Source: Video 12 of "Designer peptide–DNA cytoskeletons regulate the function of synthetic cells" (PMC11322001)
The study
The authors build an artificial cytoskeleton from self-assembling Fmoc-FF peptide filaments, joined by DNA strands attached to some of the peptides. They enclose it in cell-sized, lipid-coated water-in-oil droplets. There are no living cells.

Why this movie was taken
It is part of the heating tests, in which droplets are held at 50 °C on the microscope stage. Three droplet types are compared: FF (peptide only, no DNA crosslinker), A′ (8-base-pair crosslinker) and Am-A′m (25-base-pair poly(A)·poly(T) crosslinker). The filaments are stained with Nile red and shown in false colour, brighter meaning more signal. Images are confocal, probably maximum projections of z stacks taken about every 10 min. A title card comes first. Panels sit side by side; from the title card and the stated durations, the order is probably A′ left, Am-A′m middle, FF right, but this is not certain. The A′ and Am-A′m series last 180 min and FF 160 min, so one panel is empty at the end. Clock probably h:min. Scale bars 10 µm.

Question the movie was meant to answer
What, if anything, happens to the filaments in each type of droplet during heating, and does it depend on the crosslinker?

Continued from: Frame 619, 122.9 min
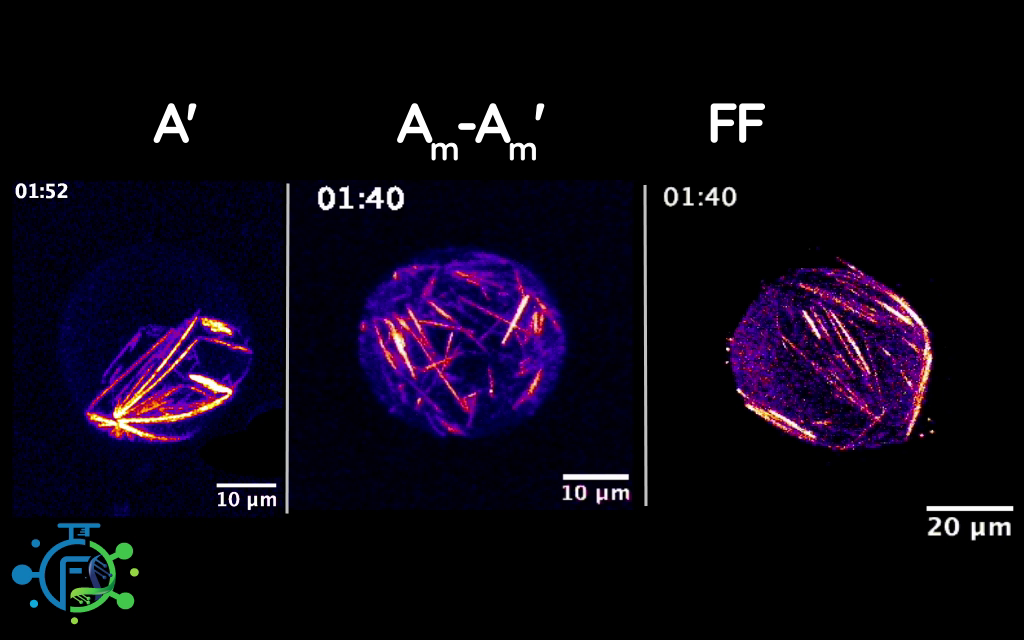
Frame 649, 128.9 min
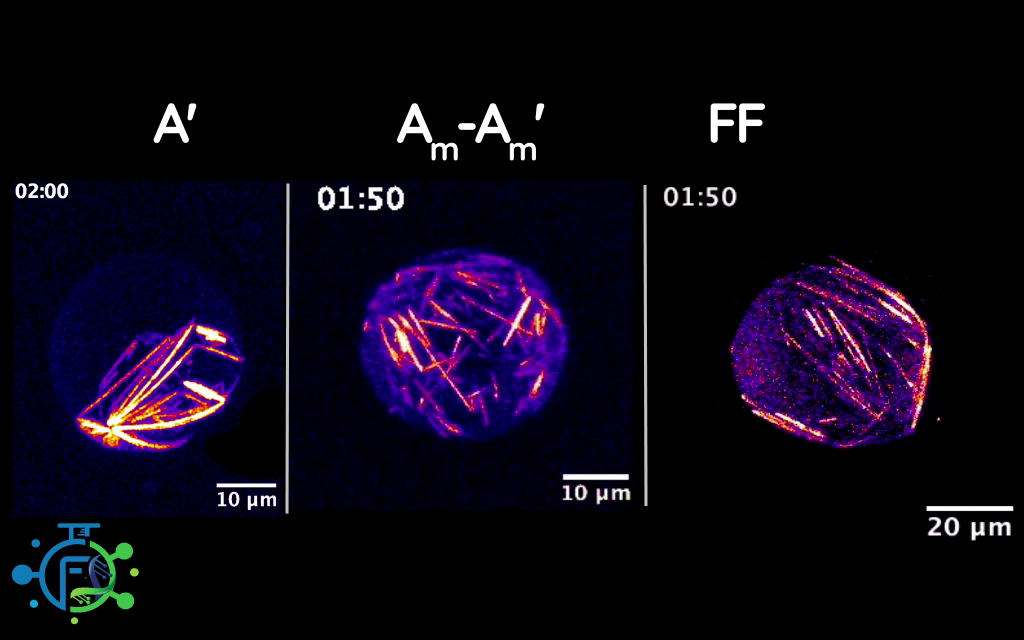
The A′ droplet drifts by roughly 2 µm and carries its filament assembly with it, so most of the apparent movement is transport of the whole droplet and not filament translocation. From 112 to 120 min, the droplet outline, both foci, the bright rod and the long-bundle tips shift the same way by similar amounts, while the bundle and rod angles barely change. The rotation within the droplet seen in the previous step has therefore largely paused, and peptide–peptide adhesion and confinement probably still hold the one-sided arrangement.

Nile red signal rises around the main focus and along the rod. Slight compaction could do this, but brightening across the assembly makes a change in focus or display scaling at least as likely.

The Am-A′m outer clusters and rod hold through 110 min, while some inner filaments shift again, so the network is anchored mainly near its boundary. In FF, the bundle tip still projects about 5 µm past the outline. The edge bundle opposite the corner dims and looks thinner, but bundles have dimmed and recovered before, so filament dissolution is not shown.

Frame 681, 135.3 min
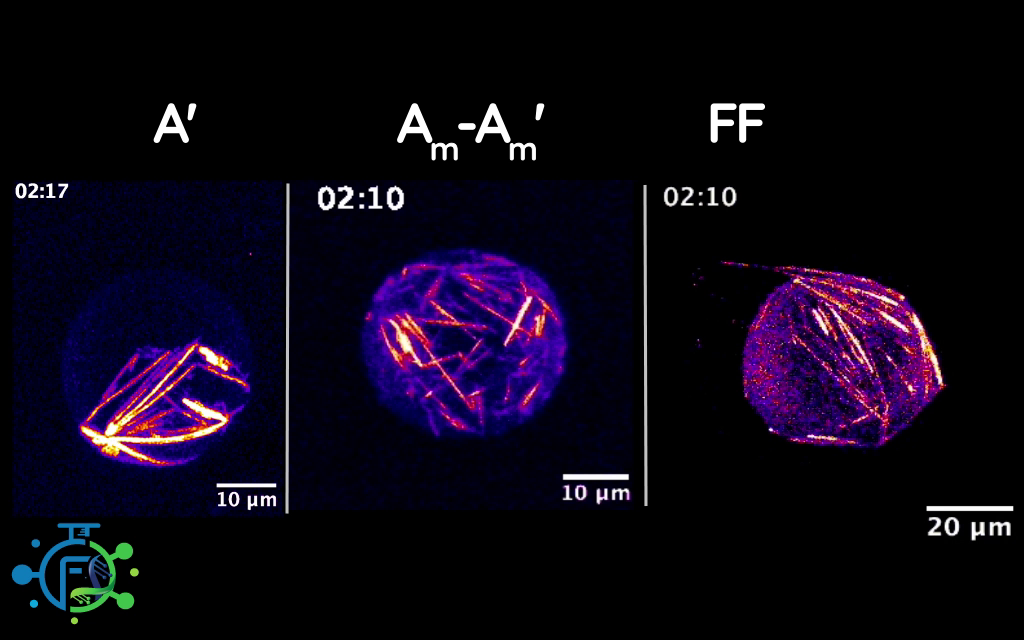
The uncrosslinked FF droplet makes its clearest rearrangement yet, mostly between 110 and 120 min. Its peripheral bundles take new angles, the flattened facets and corners of its outline shift, and the bundle whose tip already stood a few micrometres outside is replaced by a thin filament running tangentially past the boundary by roughly 15–20 µm. The inner filaments barely turn, so the droplet did not simply rotate. Stiff bundles sliding along the soft lipid–oil interface probably reshaped it and drove one end outward, either through the lipid or inside a lipid-covered protrusion. Because a bundle end was already projecting there, a filament drifting in from outside is less likely. The pattern persists at 130 min, which makes a momentary imaging glitch unlikely. Motion of FF filaments therefore needs no DNA melting.

The A′ assembly holds its one-sided form while its droplet drifts about 3 µm, mostly in the last step. The long bundles and the line joining the foci turn by about 5°, the short bundle at the hooked ends by up to 15°, but the bright rod hardly turns, so tilting or some flexing continues.

The Am-A′m outer clusters hold through 130 min, but short filaments that stood in the middle have gone or turned while a peripheral arc strengthens relative to the rest of the rim. That is a first hint that inner filaments settle at the lipid, with focus change as the alternative.

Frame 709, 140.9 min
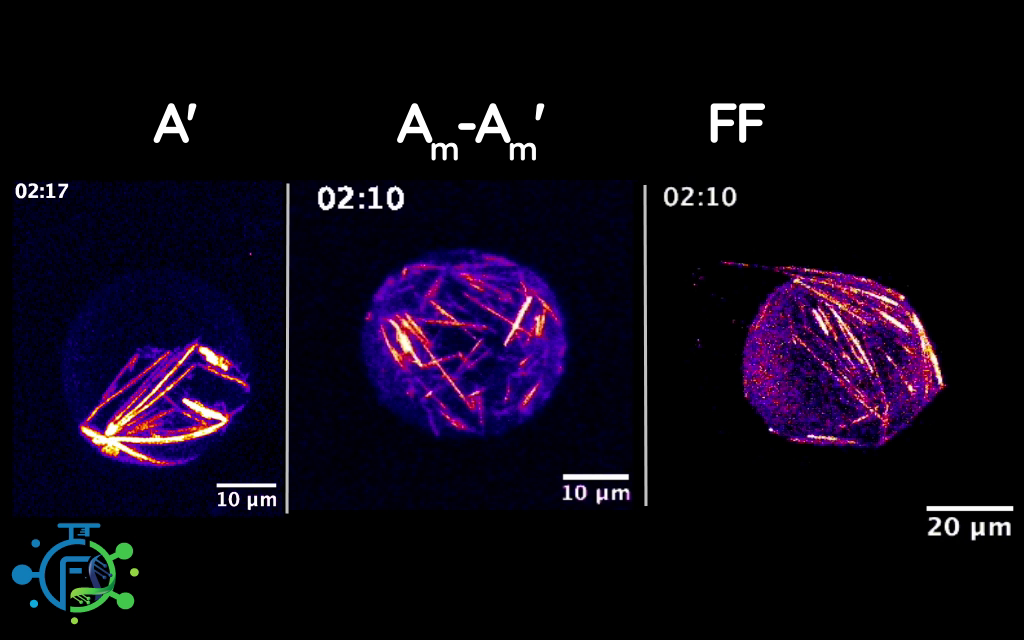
No droplet advances in time here: all three clocks stay at 2:17 for A′ and 2:10 for Am-A′m and FF, and every filament keeps its place. The same images are simply being held, so the stillness says nothing new about how stable the networks are at 50 °C.

The held images do show where each system stands after more than two hours. The A′ filaments remain joined at a focus and gathered on one side. The Am-A′m filaments are still short, crossing and spread around the droplet, as remaining 25-base-pair links would predict. The uncrosslinked FF filaments lie as long bundles along a faceted boundary. Filaments persist in all three, so the peptide stacking itself has probably survived the heat. With one droplet of each type, and a larger one for FF, the differences fit a role for the crosslinker but do not prove it.

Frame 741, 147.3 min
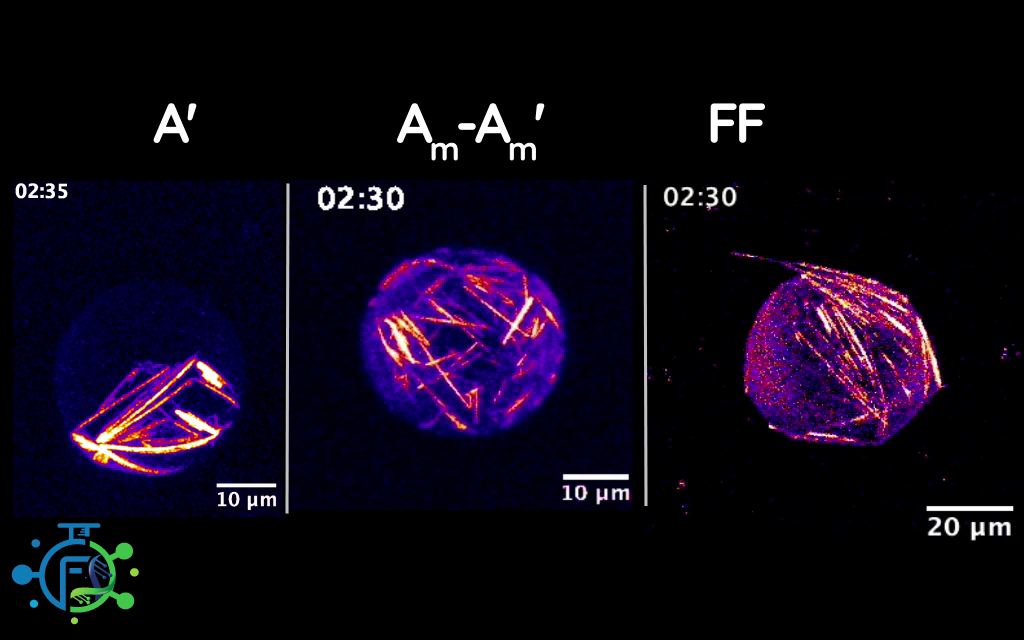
The A′ droplet keeps drifting, by about 2 µm over 18 min, and its filament assembly goes with it. The long bundles and the bright rod turn the same way by about 5° and the short bright bundle at the hooked ends by about 10°, with no new gathering. The one-sided assembly therefore moves as a nearly rigid body that tilts slightly, probably held by peptide–peptide adhesion and carried by slow flow.

In FF, the filament running past the boundary is still there after two more images, and its outer end has swung by roughly 3 µm while its base stays at the droplet. That favours attachment to the droplet over a filament drifting past, although it does not show whether lipid covers it. The inner filaments look more continuous as they converge near the corner, but speckle outside the droplet rises too, so altered display scaling may contribute.

In Am-A′m, the outer clusters and rod keep their crossings through 150 min, while the haze near the rim and the peripheral arc stay brighter relative to the rest. Filaments or dye collecting at the lipid would produce this, as could a small focus change; nothing suggests that the network falls apart.

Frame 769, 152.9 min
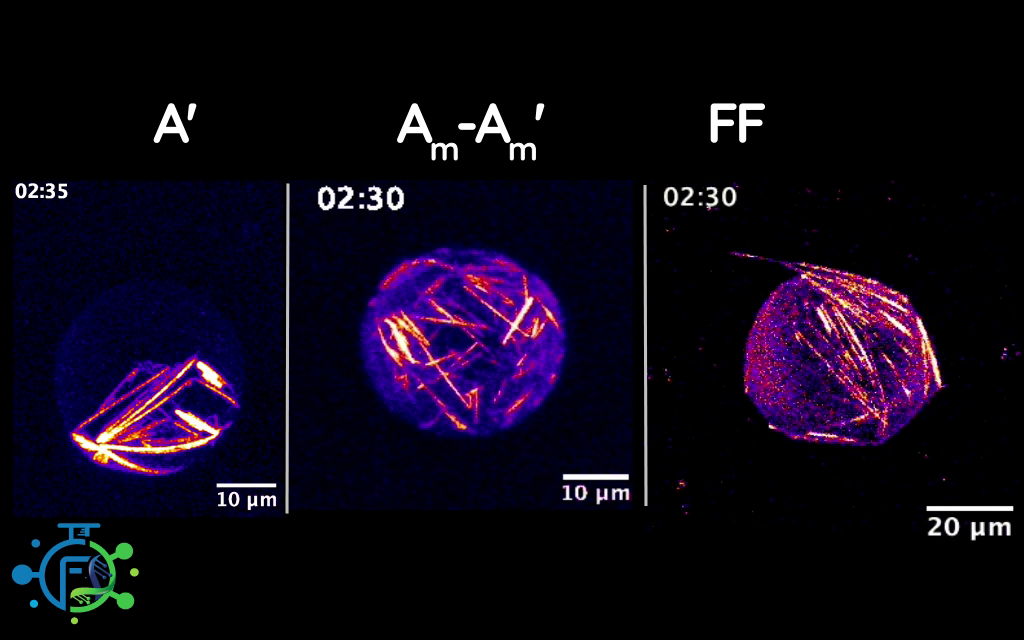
None of the three droplets advances in time here: the clocks stay at 2:35 for A′ and 2:30 for Am-A′m and FF, and every filament keeps its place. These are held images, so the stillness does not show that the A′ assembly has stopped drifting or that the FF filament outside the droplet outline has stopped swinging.

The held view does bear on where the peptide is. In A′, the Nile red signal is concentrated in the joined bundles, and the rest of the droplet is only faintly stained, whereas Am-A′m shows a stronger diffuse haze between its crossing filaments. The haze could come from dye at the lipid, unresolved thin filaments or out-of-focus ones. Gathering of most A′ filaments into bundles would fit this contrast, but the panels may be scaled differently, so the haze cannot be compared as an amount of free or short peptide.

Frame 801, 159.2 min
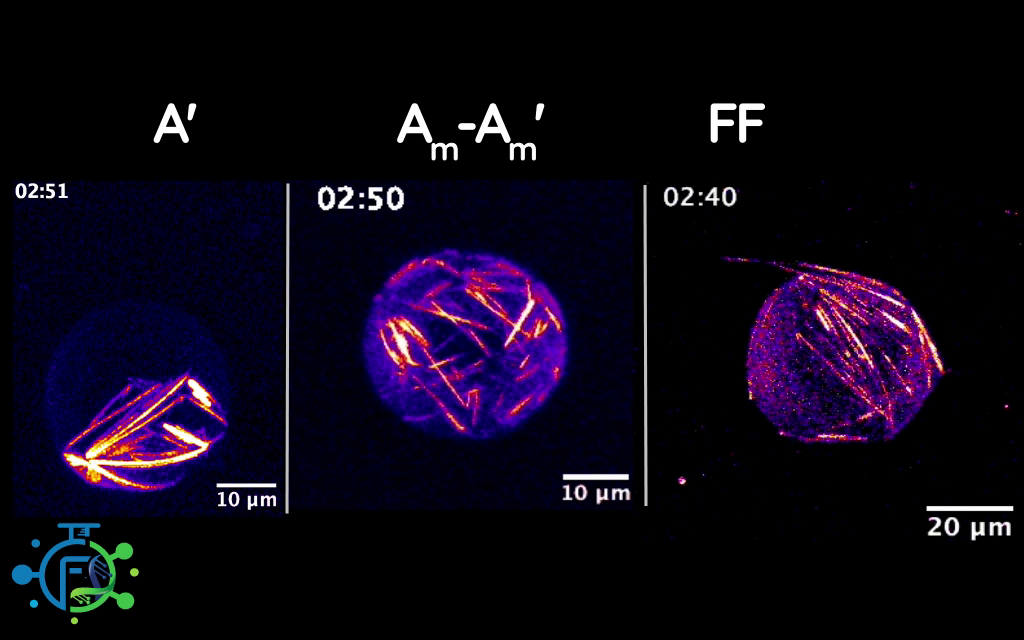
The A′ assembly rocks inside its droplet without coming apart. From 2:35 to 2:43 the long bundles, the bright rod and the short bright bundle all turn the same way by roughly 7–9°. By 2:51 they have swung back by a similar or slightly smaller amount, while the whole droplet drifts by about 3 µm. The start and end images look alike, so comparing only those would miss the swing. A reversal of this kind fits a cohesive body turned by fluctuating flow or stage convection better than a steady pull, and the persistent focus suggests that peptide–peptide adhesion still outlasts the short duplexes. One-sided gathering does not advance.

The Am-A′m outer clusters and rod hold through 2:50. The peripheral arc stays nearly as bright as at 2:30, so its gain lasts over several images, which favours filaments settling at the lipid over a passing focus change.

FF gives no new information. The image labelled 2:40 is the same one shown at 2:20, so the apparent swing of the outer filament and the dimming since 2:30 cannot be read as change, and one of the two time labels must be wrong.

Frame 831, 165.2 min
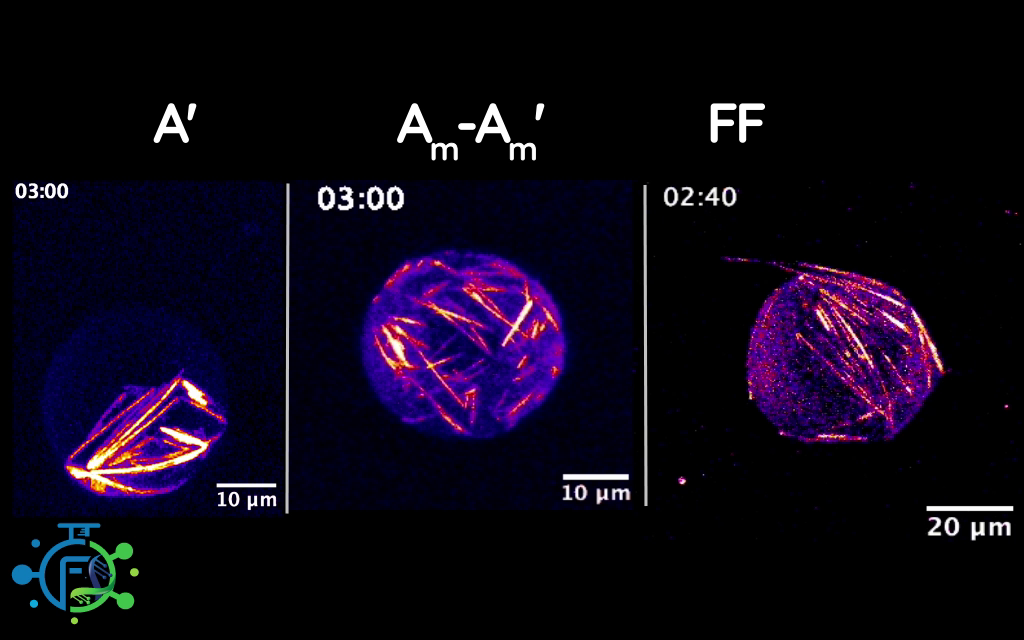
The A′ assembly swings once more as a cohesive body. Between 2:51 and 3:00 the long bundles, the bright rod and the short bright bundle at the hooked ends all turn the same way by roughly 5–7°, and the droplet drifts only about 1 µm. This is about the size of the previous swings, so fluctuating flow remains the likeliest driver. After three hours the filaments still meet at the main focus and the opposite side stays nearly empty. Some thin filaments near the focus dim, which tilt out of the imaged depth could explain, so neither further gathering nor detachment is shown.

The Am-A′m rod and outer clusters last to 3:00, while inner filaments change position once more and the peripheral arc stays bright. Enough 25-base-pair links have probably survived to hold the outer network, though crowding or adhesion to the lipid could also hold it; the inner filaments are clearly not locked.

FF is a held image labelled 2:40, its series having ended, so its stillness is not evidence of stability.

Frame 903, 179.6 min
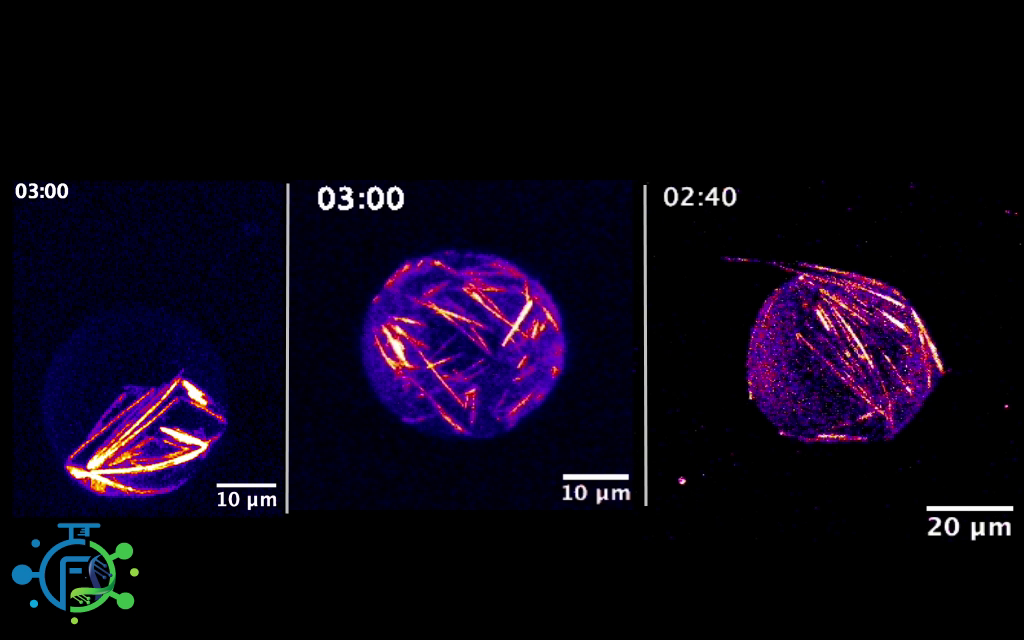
None of the three networks advances in time here: the clocks stay at 3:00 for A′ and Am-A′m and 2:40 for FF, and every filament keeps its place. These are held final images, so they add no evidence about stability at 50 °C.

The end states still bear on the question. The A′ filaments were gathered to one side by about 0:38, then mostly tilted, swung and drifted as a joined body. The Am-A′m outer clusters and rod survived, as remaining 25-base-pair links would predict, but inner filaments were gradually rearranged and the rim brightened relative to the interior, so this network drifted toward the lipid without losing its spread-out form. The FF filaments slid, reshaped their boundary and sent one filament past it, without forming a bright focus. Melting of short duplexes probably permits the A′ arrangement, but FF shows that lacking crosslinks is not enough to produce it; adhesion altered by the attached DNA is one guess. The movie measures neither melting nor depth, and shows one droplet per type, so the crosslinker's role is supported but not proven.

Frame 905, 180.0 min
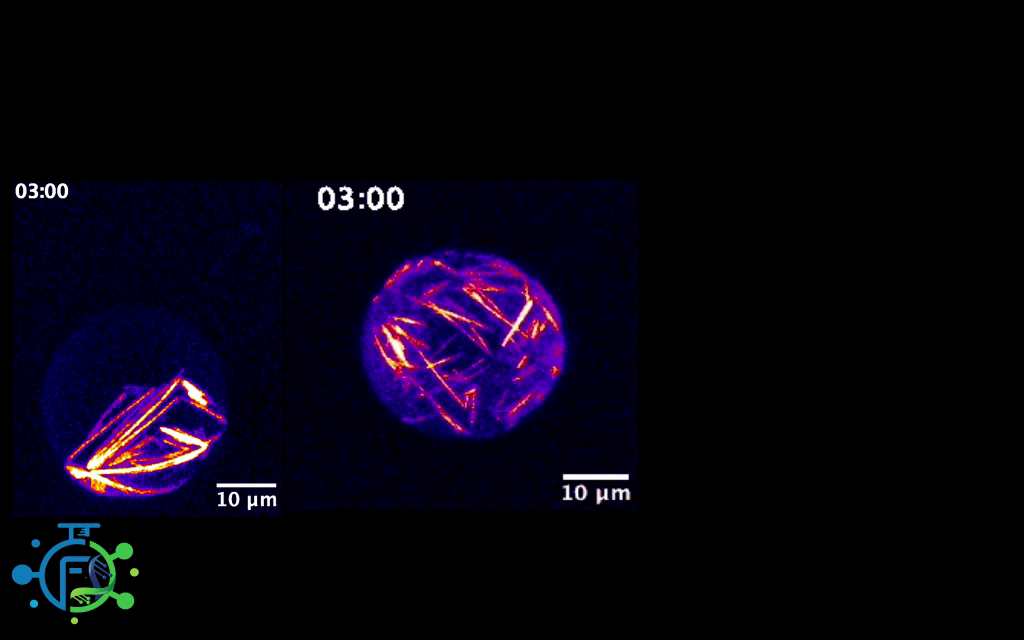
The FF droplet has not burst or lost its filaments: its whole panel, scale bar included, goes blank at once because that series ended at 2:40. A′ and Am-A′m are still held at 3:00 with every filament in place, so the peptide networks show no new behaviour. The three-way comparison is therefore secure only to 2:30, because the FF image labelled 2:40 repeats the one labelled 2:20; whether FF filaments would have kept sliding or eventually gathered is unknown.

The two remaining droplets make the stronger comparison. By their scale bars both are about 30 µm across, whereas FF was about 45 µm, so droplet size is unlikely to explain why A′ filaments lie joined in a one-sided assembly while Am-A′m filaments stayed spread out. Crosslink stability at 50 °C remains the likeliest cause, with the 8-base-pair links opening and enough 25-base-pair links holding. Different starting arrangements or filament amounts could also contribute, with only one droplet of each type shown.

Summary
Fmoc-FF peptides stack into stiff filaments inside lipid-coated droplets, and DNA on some peptides can pair to link filaments. At 50 °C, 8-base-pair links (A′) have probably melted, while enough 25-base-pair links (Am-A′m) probably survive; melting was not measured. A′ filaments already converged at one site at 0:00 and met at two bright foci by 0:15, but the imaged depth changed between those images. By 0:38 they lay mostly on one side, centred about 0.4 of the radius from the middle, and they stayed there. Afterwards the assembly turned, tilted in depth and drifted, mostly as one body, joined at its main focus to 3:00. In Am-A′m the thick rod and outer clusters persisted, but inner filaments changed course from about 1:30, the rod tilted by about 15° in all, and the rim brightened relative to the interior. FF filaments, never crosslinked, shifted inside between 0:40 and 0:50. One bundle tip stood off the outline from about 1:20, reached about 5 µm by 1:40, and was followed at 2:00 by a filament about 16 µm past the outline, as the boundary became faceted. Filaments persisted in all three droplets, so peptide stacking largely withstood the heat.

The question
Partly answered. Heating was accompanied by a one-sided, joined assembly in A′, slow remodelling with a surviving outer network in Am-A′m, and sliding with boundary deformation, but no aster, in FF. The images at 0:15–0:38 show the A′ shift, 0:10 against 3:00 shows what stays and moves in Am-A′m, and 1:20–2:00 shows the FF protrusion. The 0:00 images of A′ and FF are poor baselines, because the depth or field changed before the next image. Even the 0:15–0:38 shift could be partly a roll of the droplet's contents. Movement between lumen and boundary is only hinted at here, but the authors' single-plane movies of three Am-A′m droplets show lumen filaments disappearing while signal stays at the lipid, so outward translocation is likely there. In their other movies, some A′ and FF droplets become pointed or spindle-like with protrusions, while Am-A′m droplets stay round, which supports dependence on the crosslinker. It is not proven: this movie has one droplet per type and no unheated control, the FF droplet is larger, and the FF image labelled 2:40 repeats the one labelled 2:20.

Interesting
1. The A′ focus outlasts the expected melting of its links, whereas FF forms none. Since filaments already converged at 0:00, heat may have preserved a focus and not made it. Peptide adhesion, perhaps altered by attached DNA, could hold it. Persistence is clear; the cause is a guess. Compare non-complementary DNA strands, and report pairing with FRET-labelled strands during heating and cooling.

2. FF filaments deform the droplet gradually. A bundle end lifts off by a few micrometres over about 30 min before the long protrusion appears, and the authors' side view shows it rising from the droplet surface. Boundary stain follows the protrusion there, so a lipid cover is plausible, but that stain also builds up on filaments inside the droplet. Stiff fascin–actin bundles likewise reshape lipid vesicles (PMC7680900). Image the lipid with a dye that does not bind filaments, and vary surfactant, filament length and droplet size.

3. The Am-A′m network seems anchored at the lipid and loose in the middle: outer clusters stay while inner filaments move. Partial melting of the poly(A)·poly(T) links, or weaker anchoring away from the interface, could explain this. Confidence is moderate for the movement and low for the cause. Record full z stacks over a temperature ramp, and test a longer or GC-rich crosslinker that should not melt at 50 °C.

